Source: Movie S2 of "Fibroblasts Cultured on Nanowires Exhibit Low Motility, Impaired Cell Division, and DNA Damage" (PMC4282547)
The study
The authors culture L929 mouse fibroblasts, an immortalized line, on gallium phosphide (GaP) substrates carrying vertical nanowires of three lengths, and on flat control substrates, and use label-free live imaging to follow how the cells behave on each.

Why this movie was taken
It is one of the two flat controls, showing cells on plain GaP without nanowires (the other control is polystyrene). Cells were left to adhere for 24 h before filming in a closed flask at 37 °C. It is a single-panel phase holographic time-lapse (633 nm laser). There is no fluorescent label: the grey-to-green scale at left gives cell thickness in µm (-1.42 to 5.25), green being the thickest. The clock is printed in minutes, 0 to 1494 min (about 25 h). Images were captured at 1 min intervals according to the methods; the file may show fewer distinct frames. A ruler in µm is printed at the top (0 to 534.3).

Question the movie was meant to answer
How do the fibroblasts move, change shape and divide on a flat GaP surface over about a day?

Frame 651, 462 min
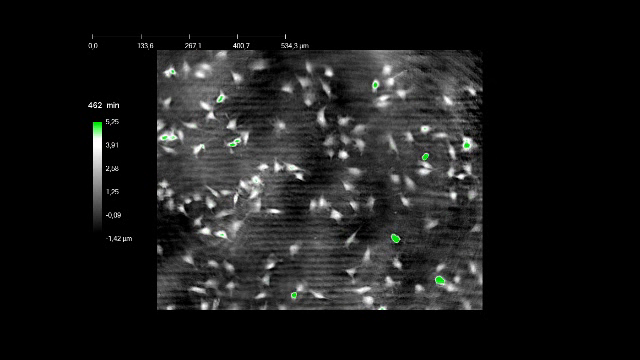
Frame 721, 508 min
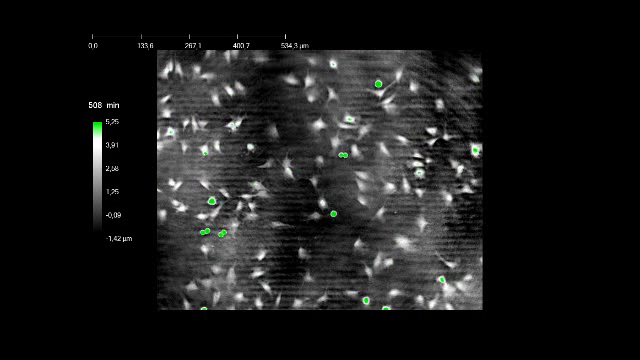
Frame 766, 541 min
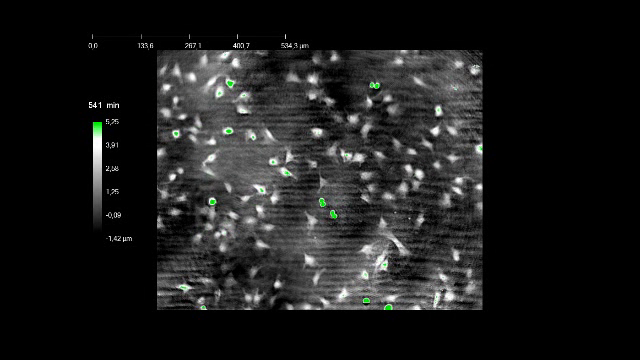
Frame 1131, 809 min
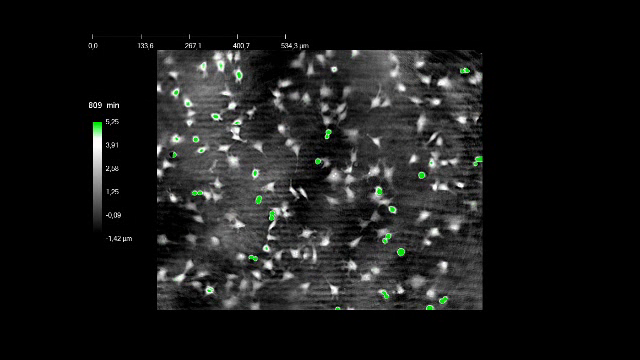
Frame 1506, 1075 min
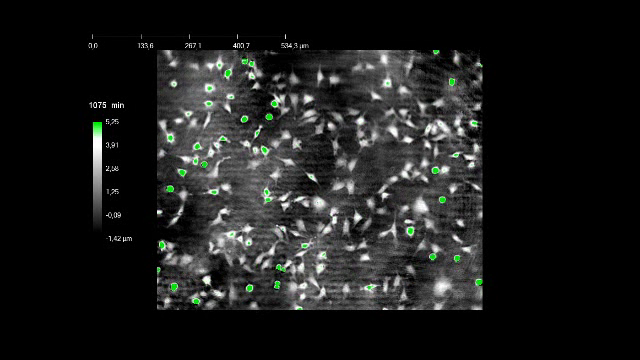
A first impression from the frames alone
A furrow closes to a doublet, reopens, and leaves one broad cell that does not divide again for about 17 h. In the frames, a rounded cell is two-lobed by about 456 min. It loses its cleft by 462, flattens as one body by 508, and stays single and unusually broad to 1494 min. Established knowledge: a regressed furrow leaves a binucleate tetraploid cell, and some such cells stop cycling. Inference: this is a directly watched origin for the giant cells seen on flat GaP. The origin could not be seen from end-point staining alone. Nuclei are not visible, and identity across long gaps rests on tracking by shape.

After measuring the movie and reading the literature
A dividing fibroblast fails to split on flat GaP
On a flat gallium phosphide control surface, one unusually large mouse fibroblast rounded up, pinched into two lobes, merged back and spread as a single broad cell that could be followed, undivided, until filming ended about 16.7 hours later.

Nuclei cannot be seen in this film, so whether the cell became binucleate, and whether it stopped cycling, cannot be tested. What can be seen is one failed division.

On flat GaP a fibroblast rounds at 432-435 min, pinches into two lobes at 453-456 min, and by 495-498 min is a single rounded body that flattens and crawls off as one cell. The first reader put the loss of the cleft at 462 min; a smaller second lobe persists, through phase-unwrapping stripes, until about 489. Re-tracking at every kept frame follows one broad body to the end at 1494 min, with steps of at most about 2 px and no daughter leaving or cell merging. Just after exit the body has about 1.3 times the mother's measured volume, whereas the nearest body after 50 screened rounding events has a median 0.57. Against this, the measured volume later dips to 0.80 of the mother or less, then climbs to about 600-740 over a few hours, faster than ordinary growth. The climb is gradual, not a jump, but its cause is untested.

Two parts of the interpretation weaken. The mother was already large: near the top of its field in volume for hours, and only 5 of 65 early mothers were as big. It may already have been polyploid, so this is not a clean origin for giant cells. And arrest is not shown. The field's doubling time is about 18-19 h, similar to Figure 3, longer than the 16.7 h watched. In the last frames the cell's outline shrinks and its thick core enlarges, as if it were rounding again. In the source paper a cell that aborted division on long nanowires divided 984 min later.

The count is one followed failure among 59 screened rounding events. Two others were ambiguous and two merged-looking pairs parted late, so I claim no rate. Long nanowires gave one similar cell; 52 polystyrene events on small sheets gave no clear failure. These numbers cannot show an effect of GaP.

The paper says flat GaP behaves normally and does not report this event, yet lists 1 +/- 1% multinuclear cells on plain GaP (Table S1, Figure 5f) and shows the same sequence on long nanowires in Figure 4b. Spontaneous cytokinesis failure in cultured mouse fibroblasts is published with nuclear reporters. This is a further case of a known event: a footnote that the control is not failure-free.

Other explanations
1) Two daughters still attached, or overlapping, that never part within the film: about 8%. Late parting is real in this movie (event 18 around frames 445-469; event 19 later). Against it: no parting or second body appears over 16.7 h.
2) One daughter lost or dead: about 5%. Volume at exit argues against; the later 0.80 ratio leaves room.
3) Track switch or later fusion: about 8% for end identity only. Steps stay at or below about 2 px and no merger is seen; the cell passes close to neighbours around frames 750-870 and 1690-1745.
4) Doublet is only a phase-unwrapping artefact and the cell slipped out of mitosis: about 5%. Clean lobes at frames 637-641 argue against.
5) Permanent arrest: not testable here; the observation is shorter than one population doubling and the cell may be rounding at the end.

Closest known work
NEAREST, opened: PMC4282547 (source): same cells, instrument and sequence, with later division after 984 min; differs in being on long nanowires. What is left as new is one watched instance on the flat GaP control.
Opened, passages: PMC13147676: spontaneous whole-genome duplication in mouse embryonic fibroblasts, over 80% by cytokinesis failure in live FUCCI imaging, about 30% of binucleate cells later dividing. Same event without a special substrate; primary cells, nuclear reporters.
Opened, passages: PMC4160194: L929 by digital holography, phase volume reports G1 or G2/M arrest; the passages retrieved did not describe failed cytokinesis.
Abstracts only: PMC554097 (mammalian cells lack checkpoints for tetraploidy and cytokinesis failure); PMC6702736 (furrow fate and binucleation in detached, re-adhering fibroblasts); PMC6721694 (polyploid cells from failed cytokinesis and multipolar divisions).

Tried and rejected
Arrest for about 17 h: rejected as a conclusion (shorter than one doubling; possible rounding at the end). Cleft lost by 462 min: rejected, second lobe to about 489. Clean origin of a giant cell: weakened, the mother was already large. My earlier worry about a track switch at frames 1113-1257: re-tracked and not supported. Failure rate on flat GaP: not claimed (2 ambiguous, 2 late partings among 59). A huge mitotic cell at (440,280) became multilobed and ended in a cluster, unresolved; a giant at (404-430,185) stayed thick for long but neighbours prevented a reading. The SD5 detector returned many non-mitotic thick cells, so no rate there.

